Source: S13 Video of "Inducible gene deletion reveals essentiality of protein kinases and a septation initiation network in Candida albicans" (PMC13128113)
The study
The authors remove individual protein kinases from C. albicans, by inducible gene deletion or by auxin-induced protein degradation, and film the cells to learn what each kinase does. In the degradation strains, the only copy of the protein carries a degron tag, and the auxin analog 5-Ad-IAA triggers its destruction.

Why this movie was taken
It is the control for a movie of cells with degron-tagged Dbf2 kinase. The cells here have untagged Dbf2 but get the same treatment. They are probably the heterozygous strain with a single untagged DBF2 allele (stated for the matching stained control figure, not in this caption). YPD-grown cells were placed in a dish, covered with a YPD agar pad containing 1 µM 5-Ad-IAA and kept at 30°C. Single panel, transmitted light (DIC), no fluorescent marker. One image every 5 min; the printed clock (hours:minutes) runs from 00:00 to 10:00. No scale bar is visible in the frames shown.

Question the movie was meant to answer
How do cells with untagged Dbf2 grow, divide and look over time in the presence of the auxin analog?

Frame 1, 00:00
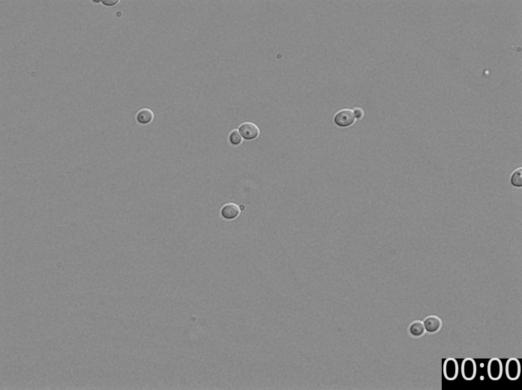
These *Candida albicans* cells are growing in the yeast form and dividing by budding, each at its own point in the cycle. Two lone oval cells have no bud, another carries a small bud, and two are paired with a large bud or daughter. Transmitted light does not show whether a septum already separates those pairs. The dark dot inside several cells is probably a granule in the vacuole.

In a normal cycle, polarized secretion builds the bud, the nucleus divides between mother and bud, and an actomyosin ring and a chitin-rich septum close the neck. Enzymes then digest the septum so the daughter can detach. Dbf2 is an NDR-family kinase that works with Mob1 in the mitotic exit network. In *C. albicans* it is reported to be essential, mainly for spindle organisation and for signalling contraction of the actomyosin ring [PMC5995815].

Here Dbf2 has no degron, so 5-Ad-IAA should leave it intact. The movie therefore tests whether the drug, the pad or the imaging disturbs division by itself, and perhaps whether one DBF2 allele is enough. If Dbf2 works normally, these buds should grow, divide and bud again. At time zero the smooth, compact ovals show no chains or elongated buds, so the cells start out looking healthy.

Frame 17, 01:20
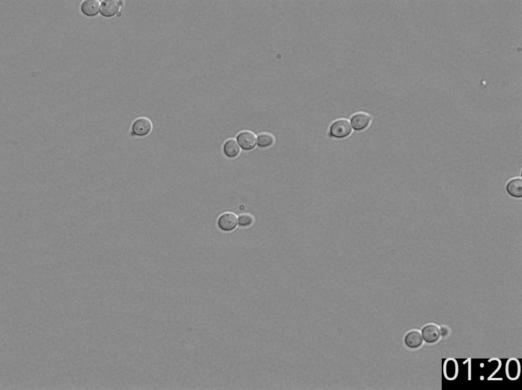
The cells are completing one budding cycle and starting the next. The small bud of one mother grows to nearly her size by about 00:55, and by 01:20 a bud tip forms at her opposite pole while her daughter's free pole also becomes pointed. A new bud normally follows mitotic exit and a return to G1, where Cdc42 marks a site and directs secretion there. This suggests that mitotic exit works with 5-Ad-IAA present, although the touching cells leave septation and separation unproven.

In the central pair, the larger cell buds around 00:50–00:55, away from its partner, and the bud enlarges quickly to an oval by 01:20. The lower lone cell buds at 00:55–01:00 and also carries an oval bud by 01:20, while the other lone cell now shows a bud tip. The larger cell of the lower pair has budded. Both smaller partners in these two pairs have not, as expected if small daughters need longer in G1 to reach budding size. The first mother and daughter reach this point almost together, so such a delay is not general.

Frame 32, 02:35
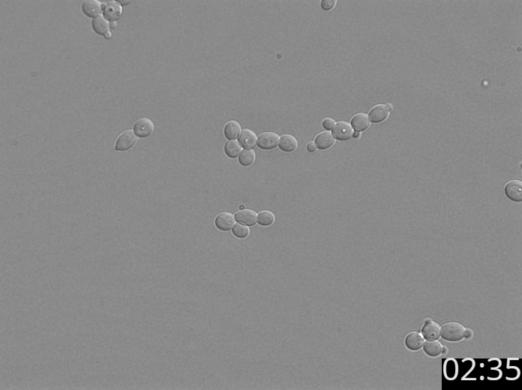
The cells are proliferating through repeated budding cycles, so 5-Ad-IAA does not visibly stall growth when Dbf2 is untagged. In the right-hand pair of the upper row, both cells bud at their outer poles at 01:20–01:25, and the buds become large ovals by 02:00–02:15. Between 02:20 and 02:30 all four bodies start new buds, giving 60–70 min between bud emergences. The larger cell of the central pair keeps the same rhythm: after budding at 00:50–00:55 she buds again at 01:55, together with her new daughter.

New daughters bud at the pole opposite their birth site, while several mothers rebud beside the previous neck. The smaller partners of the two older pairs, which had lagged, bud at 01:35–01:45 close to the junction with their partner. This mixture fits the bipolar pattern known in *C. albicans*, in which landmark proteins at the poles guide Cdc42, and it helps explain the branching chains. The daughters are oval, with no hyphal outgrowth.

In the lower group the mother's second bud first appears as a bright, defocused body at the neck at 02:05 and swings into the plane by 02:20, so buds can also grow up or down. Rebudding on both sides of a neck suggests that mitosis and mitotic exit are finishing. Contact could mean undigested septa or merely confinement under the pad, so separation remains unproven.

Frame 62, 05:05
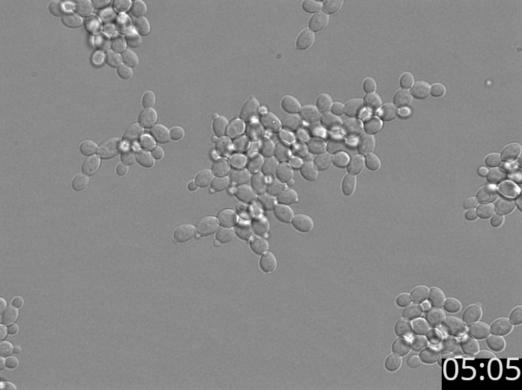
The cells keep completing budding cycles, now through about three rounds, so growth stays exponential with 5-Ad-IAA present. The isolated pair becomes roughly 14 visible cells and buds by 05:05. One lineage on the underside of the right-hand chain shows the rhythm: a bud that appears at 02:30 is a sizeable oval by 03:00 and buds at its far pole at 03:35. That daughter is large by 04:15 and starts its own bud at 04:30–04:35. These intervals of about 55–65 min imply that Cdc42-directed growth, mitosis and mitotic exit keep recurring.

A second layer begins much earlier than crowding alone would require. From about 02:45 to 02:50, bright bodies appear on cells in the isolated pair and the central clump, when each has only a few cells. One swings into the plane by 03:05 as an ordinary oval bud, and others enlarge in place into cells lying on their neighbours. They are therefore mostly out-of-plane buds, rather than dying cells. Cells whose sides are occupied probably bud toward the pad or the dish, and later crowding adds to this.

The two upper colonies meet around 02:55–03:00 and the lower one joins them at about 04:25–04:35. Edge cells remain oval yeast, without hyphae or long chains of narrow buds. Crowding still hides whether individual septa are digested.

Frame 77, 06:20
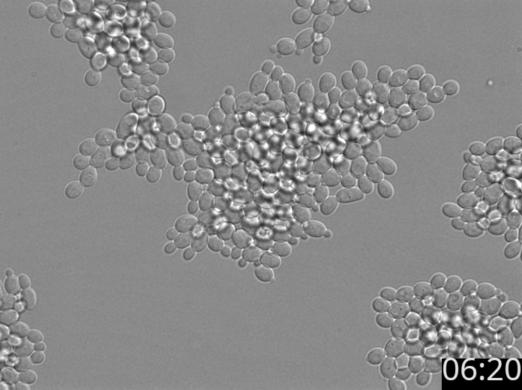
The cells keep cycling through budding as the colonies grow upward as well as outward. One cell on the lower edge emerges as a bud at 05:10–05:15, is full-sized by about 05:55 and shows its own tiny bud at 06:20. This span of 65–70 min is close to the earlier cycles, so there is no clear slowing with 5-Ad-IAA present. The formerly isolated group joins its neighbours around 05:40–05:45. Bright, defocused cells now fill the central colony, probably from out-of-plane buds and from crowding; they do not by themselves indicate death.

The last daughter of the lineage on the underside of the right-hand chain grows unusually long, but it buds at its tip at 05:30, only 55–60 min after it emerged. Its daughter is oval. Its length therefore reflects more elongated growth within a normal cycle, rather than a division block.

The same cell gives the clearest view of separation so far. A neighbour's bud grows against its flank from 05:35–05:40, and by 05:45 the long cell has swung sideways with its daughter still at its tip. Its birth pole slides off the mother's base and lies free and rounded beside her by 05:50–05:55, with a narrow gap between them. The mother–daughter link has probably broken about 70 min after the bud emerged. The septum is too fine to see, but this is what its digestion should allow.

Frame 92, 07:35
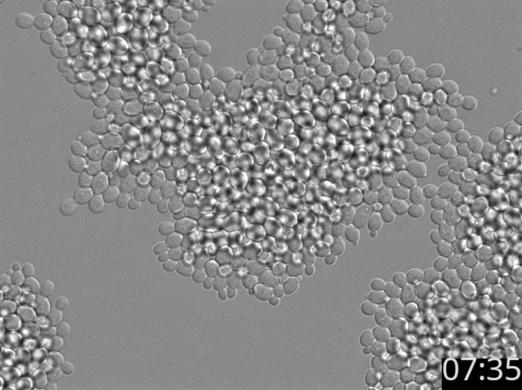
The cells keep budding at an undiminished pace with 5-Ad-IAA present, and much of the new growth now goes into stacked layers. The unusually long edge cell gives the clearest evidence: a new bud appears at 06:25–06:30, about 55–60 min after its first, at the end that had joined it to its mother. This bud becomes an oval by about 06:50–07:00 and starts its own small bud at 07:25–07:30. This supports recurrent mitotic exit and bipolar site choice, and its oval daughters suggest that the mother's length is not an inherited division defect.

The top colony touches the central one around 06:40–06:45, the two right-hand colonies join by about 06:50–07:00, and the central mass reaches them by about 07:35. Meanwhile the multilayered region spreads almost to the margin while the edge advances only a few cell widths, probably because neighbours and the pad resist sideways movement. Many stacked cells show smooth, closed outlines, supporting displacement or out-of-plane budding rather than lysis. Septum cleavage remains unresolved inside the pile.

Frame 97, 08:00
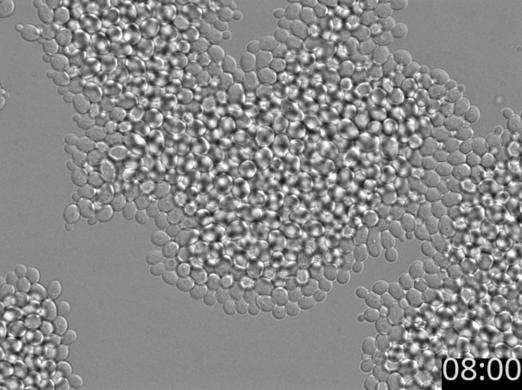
The cells are still starting new budding cycles after eight hours with 5-Ad-IAA, with no sign that division is slowing. At the upper-left tip, the outermost cell is unbudded at 07:35, pushes out a bud at its free pole around 07:50 and carries a distinct small bud by 08:00. The outermost cell of the left-hand lobe also gains a tiny bud. On the lower right edge, a cell with a tiny tip bud at 07:35 carries a sizeable round daughter by 08:00. That rapid enlargement fits the earlier cycle time and suggests that secretion and wall synthesis remain strong, so nutrients probably do not yet limit the edge cells.

Between the top and central colonies, crowded cells move out of the single layer, and the two stacked regions join into one pile. The visible margin remains oval yeast without hyphae or narrow chains. Tight packing still prevents a judgement on individual septa.

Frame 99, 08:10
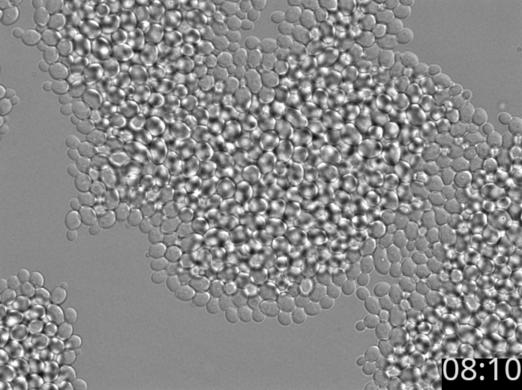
The colonies are closing the gaps between them mainly by pushing cells sideways, while division continues. Ten minutes of a 60–70 min cycle adds only about 10–12% biomass. Yet the inlet between the central colony's lower right edge and the right-hand colony shrinks by 08:05 and is filled by 08:10, as cells on both sides move toward each other. Growth throughout each colony probably builds pressure that open agar relieves. The notch between the two upper lobes narrows similarly, and cells there stay mostly in one layer, so stacking is not the only outlet.

Rearrangement this rapid is easier if cells can slide or hinge past one another. That is compatible with normal separation, but I cannot follow individual necks in the packed sheet.

The tiny bud on the left-hand lobe is clearly larger by 08:10, and the one at the upper-left tip also seems to enlarge, so bud growth continues with 5-Ad-IAA present. Edge cells remain oval.

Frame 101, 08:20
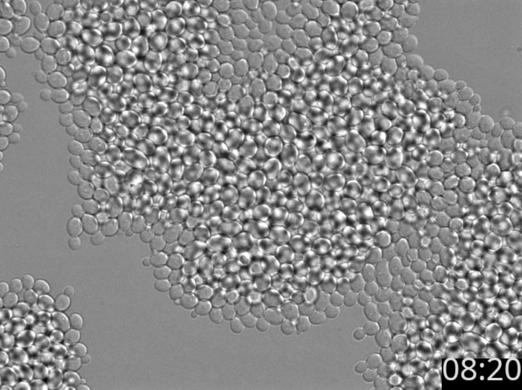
The gap between the two upper lobes now closes, because growth inside each lobe keeps pushing its margin into open agar. A narrow cleft is still open at 08:10, shrinks by 08:15 and is filled with a flat sheet of cells by 08:20. As at the lower right inlet, ten minutes of budding is too little to account for this, so most of these cells were probably pushed in from the sides. The field also drifts slightly, but that cannot explain neighbours coming together.

Where the central and right-hand colonies met earlier, sideways room has run out. Several cells in the seam now look bright and defocused, so stacking is probably beginning there: cells fill the gap first and leave the plane later.

Budding continues with 5-Ad-IAA present. A tiny bud on the central colony's lower left edge becomes distinct, and the left-hand lobe's bud enlarges again. Piled cells keep closed outlines, with no evident lysis, while septum cleavage remains unresolved.

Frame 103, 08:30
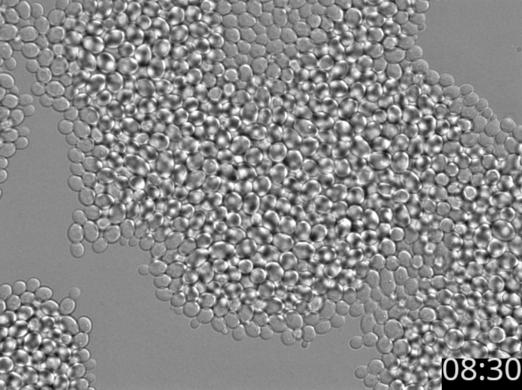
The crowded cells are now moving from filling gaps sideways to stacking, as continued budding loads flat areas that no longer have open agar beside them. In the seam between the central and right-hand colonies, rounder, brighter cells encroach on the flat sheet through 08:25 and 08:30, leaving a smaller single-layer patch. The sheet between the upper lobes also shrinks from its lower side. This supports the earlier idea that cells spread first and leave the plane later, probably when lateral pressure exceeds the resistance of the pad and of adhesion to the dish.

Where agar is still open, margins keep advancing: the lower edge of the central colony moves slightly further than the field's drift, and the channel beside the left-hand lobe narrows. The small bud on the central colony's lower left edge becomes a clear round bud by 08:30, so polarized growth continues with 5-Ad-IAA present. Visible edge cells remain oval, without evident lysis; the pile still hides septum cleavage.

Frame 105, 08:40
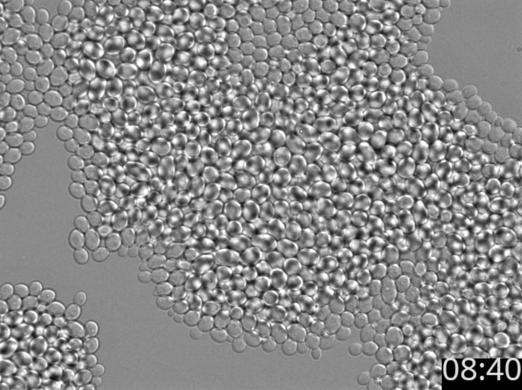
The colonies keep merging wherever open agar still separates them. A separate colony has come in from the left, and the channel between it and the central mass closes from its upper end downward: a cleft still open at 08:30 is largely bridged by 08:35, and by 08:40 a continuous flat sheet joins the two, leaving only the lower, wider part open. As at the earlier inlets, cells pushed in from both sides probably account for more of this than new buds. The new junction stays in one layer, so sideways movement still comes first where there is room.

The older seams, now enclosed, continue to stack. Between the central and right-hand colonies, bright, defocused cells take a little more of the flat patch. The unusually long cell followed earlier at this edge is now enclosed there and remains in plane.

Division continues with 5-Ad-IAA present: a faint bud on the lower left colony's edge becomes a clear oval, and a tiny bud on the central colony's lower margin enlarges. Edge cells remain oval, without evident lysis; septum cleavage is still unresolved.

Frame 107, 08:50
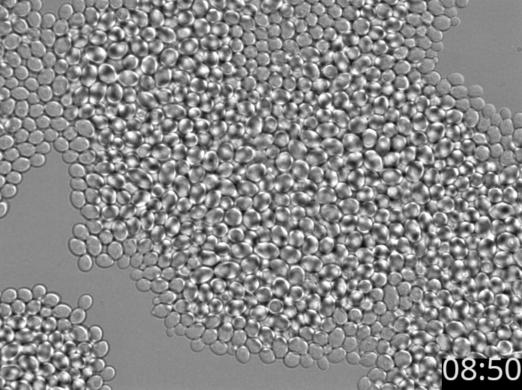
The packed colonies keep growing outward and upward together, with no sign that 5-Ad-IAA is slowing them. The channel between the left-edge colony and the central mass closes further, its head moving down at an even pace by nearly two cell widths beyond the drift. The small notch between the central colony's lower margin and the right-hand colony also fills, giving a continuous flat edge. Both again favour sideways movement where agar is open.

Enclosed flat regions are still being lost to stacking: bright, defocused cells encroach on the sheet between the upper lobes and on the patch around the elongated cell, which itself stays in plane. Inside the pile, many cells keep the same neighbours for ten minutes while their focus changes. The mass is not rigid, because its lower part moves about 1.4 times as far as its upper part. It therefore stretches, by roughly 1% of area in five minutes, with little local rearrangement, whereas the free edges rearrange faster.

Small buds persist on oval margin cells, including the upper lobe's right edge. Lysis is not evident, and septum cleavage remains hidden.

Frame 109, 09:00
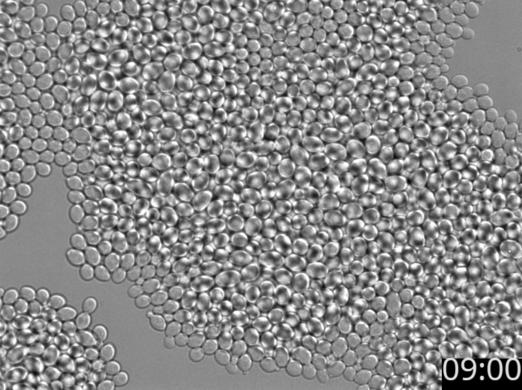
The colonies keep pressing into one another and piling up, driven by continued budding with 5-Ad-IAA present. The left-edge and central colonies move toward each other, so the channel between them loses more than a cell width. Its closed end also advances by about a cell width beyond the drift, so the walls converge and the channel zips shut at once. The lower left colony and the central colony also draw nearer, leaving a thinner strip of open agar.

The sheet between the upper lobes loses more of its flat area to bright, defocused cells. The pile moves as a stretching sheet: cells in its lower part travel about 1.4 times as far as those near the top, a smooth gradient that drift alone cannot produce. Growth spread through the mass probably causes it, since each cell is carried by all the growth behind it. Neighbours largely persist, so the stretch involves little mixing.

A tiny bud at the pole of an oval cell on the central colony's lower left edge becomes distinct, so new cycles still begin. Septum cleavage remains unresolved.

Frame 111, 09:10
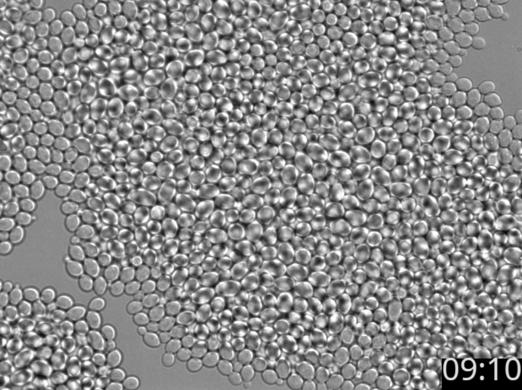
The last strip of open agar between the lower left and central colonies is closing, as growth inside both pushes their margins together while 5-Ad-IAA is present. The central colony's lower left corner advances quickly toward its neighbour, whose own margin mainly slides sideways beneath it. By 09:10 the cells there are almost touching, probably with contact to follow. The two margins move at different speeds and in different directions, which uniform drift cannot produce.

The channel between the left-edge colony and the central mass shortens by about a cell width beyond the drift while its walls also converge, so zipping and wall convergence continue together. The inlet on the right side of the upper lobe narrows too. In the pile's centre, neighbours keep roughly their arrangement and focus changes are modest, so most visible rearrangement remains at free edges.

New cycles still begin: a tiny bud appears at the outer pole of a cell on the central colony's corner by 09:05, and probably another on the left-edge colony by 09:10. Margin cells remain oval, without evident lysis; septum cleavage is unresolved.

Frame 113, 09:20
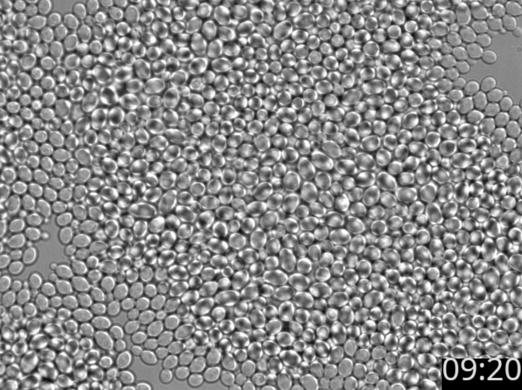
The lower left and central colonies are now joined, as continued growth with 5-Ad-IAA present pushes both margins into the last agar between them. They touch by 09:15, and by 09:20 a broad flat sheet of cells spans the junction. It cuts the open agar into a small pocket beside the left-edge colony and a shortening strip below. The central colony's corner cells shift sideways into the pocket, so most of the closure is probably displacement rather than new budding, as at earlier seams. The sheet is still one layer.

The left-edge colony travels about twice as far as the deep pile, supporting the earlier view that the mass deforms. The right-hand inlet of the upper lobe also narrows as its two sides approach each other, which drift cannot explain.

The probable bud on the left-edge colony is now distinct, confirming that a new cycle began there. Edge cells remain oval, with no evident lysis; septum cleavage is still unresolved.

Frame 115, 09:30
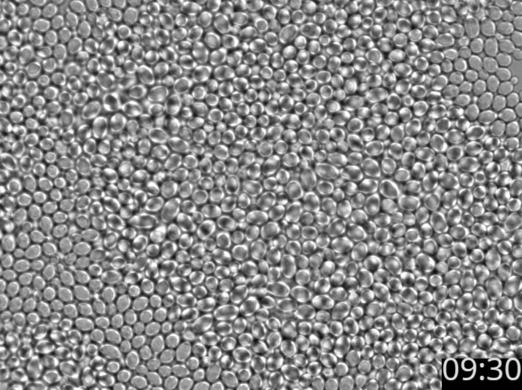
The colonies have now lost almost all the open agar in view, because budding throughout the mass keeps pushing flat margins together with 5-Ad-IAA present. Cells fill the pocket beside the left-edge colony and the strip below it by 09:25, and by 09:30 one continuous single-layer sheet spans both. The inlet of the upper lobe is narrower at 09:25 and nearly closed at 09:30, leaving a sliver of agar at the far right. Five minutes is under a tenth of a cycle, so displacement must have filled the pocket. Cells had to slide or hinge apart to do so, which is compatible with septum cleavage without proving it.

Farther up the left-edge colony, bright, defocused cells take over part of the older flat sheet, again suggesting that confined cells stack once sideways room runs out. The pile's centre mostly keeps its neighbours. A small bud is visible on an oval cell facing the last agar, and visible cells show no hyphae or evident lysis. With few free edges left, new cycles will be harder to follow.

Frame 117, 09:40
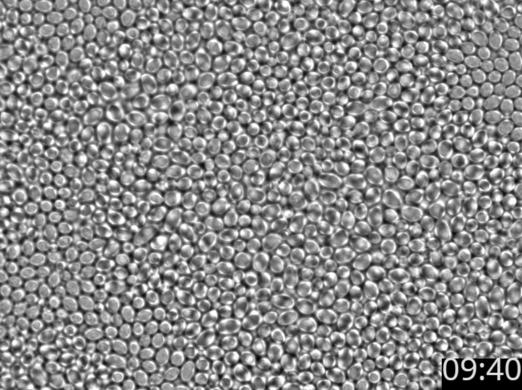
The cells now have no open agar left in view, so continued budding with 5-Ad-IAA present must push them past one another, out of the field or into another layer. The last sliver beside the upper right sheet is covered by 09:35. The lower left sheet, which became continuous only ten to fifteen minutes ago, is already shrinking as bright-rimmed, defocused cells encroach from its sides, and the upper right sheet also loses area. A focus change may exaggerate this, but the uneven encroachment still fits stacking after sideways room runs out.

The packed mass also stretches as it moves. Cells in the lower left sheet travel about 1.3–1.4 times as far as those in the central pile, with cells in between moving intermediate distances. Uniform drift cannot produce that gradient; growth distributed through the mass probably does, pushing cells beyond the field. Pile neighbours largely persist.

I cannot trace a new bud reliably here. Visible cells remain oval, without hyphae or evident lysis; septum cleavage is unresolved.

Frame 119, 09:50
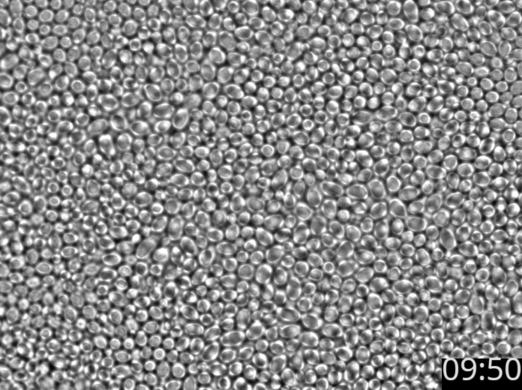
The cells are turning the last single-layer areas in view into a stack, because growth continues in a field with no free margin. The lower left sheet is already broken up by bright bodies at 09:45, and by 09:50 only small in-focus groups remain near the bottom. The upper right sheet shrinks to a narrow band at the edge of view, partly because its cells also shift out of the field. This takes the lower left sheet within about 20–25 minutes of its closing.

Many sheet cells are not ejected as a group: they keep their places and neighbours while they fade and look smaller and rounder, and bright bodies appear in the gaps between them. Out-of-plane budding or tilting of crowded cells could do this. A shift of the focal plane would look similar, and probably contributes because both sheets fade together.

The pile still stretches. Its lower part moves about 1.3 times as far as its upper part, which uniform drift cannot explain. Many neighbours stay together, so internal rearrangement remains slow. Individual buds and necks cannot be followed here, so continued division is inferred from this expansion. Cells remain oval, without hyphae or evident lysis in 5-Ad-IAA.

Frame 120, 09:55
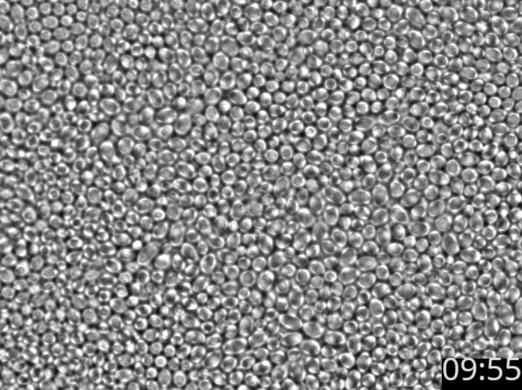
The pile keeps expanding in the same way, with little other change in these five minutes. Cells near its lower edge again move about 1.3 times as far as those higher up, while most neighbours stay together, so the mass stretches rather than just drifting. This stretch adds only about 1% of area in five minutes, while a 60–70 min cycle should add about 5–6% biomass. If cells still divide at that rate, most of the new growth must go into thickness. Slower growth from crowding or nutrient depletion would look the same here.

Consistent with stacking, the flat band at the upper right is now almost gone, though some of its cells left the field, and a few cells in the pile's centre turn bright or blurred as they shift in depth or focus. Visible cells remain oval yeast with 5-Ad-IAA, without hyphae or evident lysis. New buds and septum cleavage cannot be followed.

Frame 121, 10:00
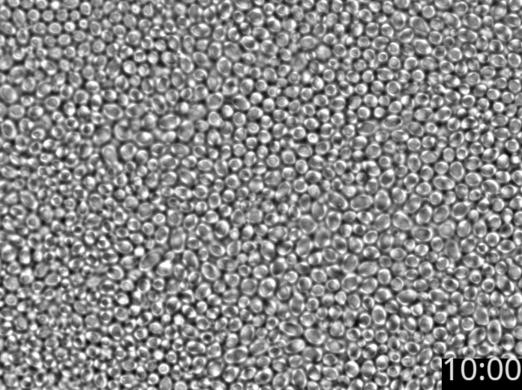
The packed cells keep moving apart slowly and shifting between layers, much as in the previous interval. Cells near the lower part of the pile again travel about 1.2–1.3 times as far as those higher up. Most neighbours persist, so the mass still stretches as a connected sheet. The modest brightness changes fit shifts in depth or focus; no cell visibly collapses, but death of a few cells inside the stack cannot be excluded.

Over ten hours, cells with untagged Dbf2 grew from a few yeast into a multilayered mass. The repeated budding traced earlier, about every 55–70 min, indicates that mitotic exit and polarized growth tolerate 5-Ad-IAA and the imaging. Cells remain mostly oval, without hyphae or evident narrow chains. Defects in degron-tagged Dbf2 cells are therefore unlikely to come from treatment alone. The septum itself was never resolved, although one edge daughter came away from her mother at about 05:45–05:55. Late division rates cannot be measured here.

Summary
*Candida albicans* yeast grow by budding: Cdc42-directed secretion builds a daughter, the nucleus divides, and after mitotic exit the neck is closed by a ring and septum. Dbf2 is reported to be essential in this species, mainly for spindle organisation and for signalling ring contraction [PMC5995815]; here it is untagged. A few single and budded cells at 00:00 begin repeated cycles, with new buds every 55–70 min in lineages traced to about 07:30. Daughters born in the movie mostly bud opposite their birth site, while several mothers rebud beside the old neck. Buds growing out of the plane start a second layer from about 02:45, when groups have only a few cells. Colonies meet from about 03:00, and by 05:05–06:20 stacked cells fill the crowded centres. At margins, new buds still emerge at 07:50–08:00 and 09:05–09:20. From 08:05 to 09:35 growth pushes flat margins together and closes the remaining agar, probably by sideways displacement more than local budding. The last flat sheets are lost within about 20–25 min of closing, and by 10:00 a stretching multilayer fills the view.

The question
The movie answers clearly for growth and shape, partly for division. With 5-Ad-IAA, cells with untagged Dbf2 bud repeatedly and remain mostly oval, without hyphae, evident narrow bud chains or lysis. The frames from 00:00 to 07:35 show successive generations, those to 09:20 show continuing budding at the edges, and 10:00 shows the crowded mass. Repeated rebudding implies successful mitotic exit. One edge daughter comes away from her mother at about 05:45–05:55, roughly 70 min after she emerged, so separation probably occurs at least there. Septa and nuclei are never resolved, and late division rates cannot be measured. The paper's companion movie of degron-tagged Dbf2 cells looks very different, with buds drawn out into long tubes by about 02:35–03:15. Its wild-type movie, in which no drug is listed, shows oval yeast that rebud roughly hourly once started. A mild drug effect remains possible without a matched untreated strain, but treatment alone causes no gross division defect.

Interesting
1. Cells go out of plane in two ways: buds rise from small groups from 02:45, and flat sheets spread into agar and are lost soon after enclosure. In the last sheets cells keep their neighbours while bright bodies appear between them, so upward budding may matter as much as lateral pressure; a focus shift may add to it. The sequence is well supported, the mechanism less so. Vary pad stiffness or adhesin expression and image in z.

2. One unusually long edge cell emerges at 04:30–04:35, buds at its tip at 05:30 and at its birth end at 06:25–06:30, producing oval daughters. These intervals are as short as its neighbours', so its length comes from more elongated growth within a normal cycle, perhaps from a chance change in polarity or ploidy, rather than from a delay. The timing is clear, but this is one cell. Track many lineages with nuclear and septin markers.

3. Late in the movie the mass spreads by only about 1% of area in five minutes, while a 60–70 min cycle would add 5–6% biomass. Either most growth goes into thickness or division slows through crowding or nutrient loss. The spreading rate is measured, the cause unknown. Many profiles at 10:00 look smaller and rounder, but cells followed in the last sheets change this way within 15–30 min, so tilting or focus explains much of it. Measure thickness and cell volume by 3D wall staining, and compare with perfused colonies.

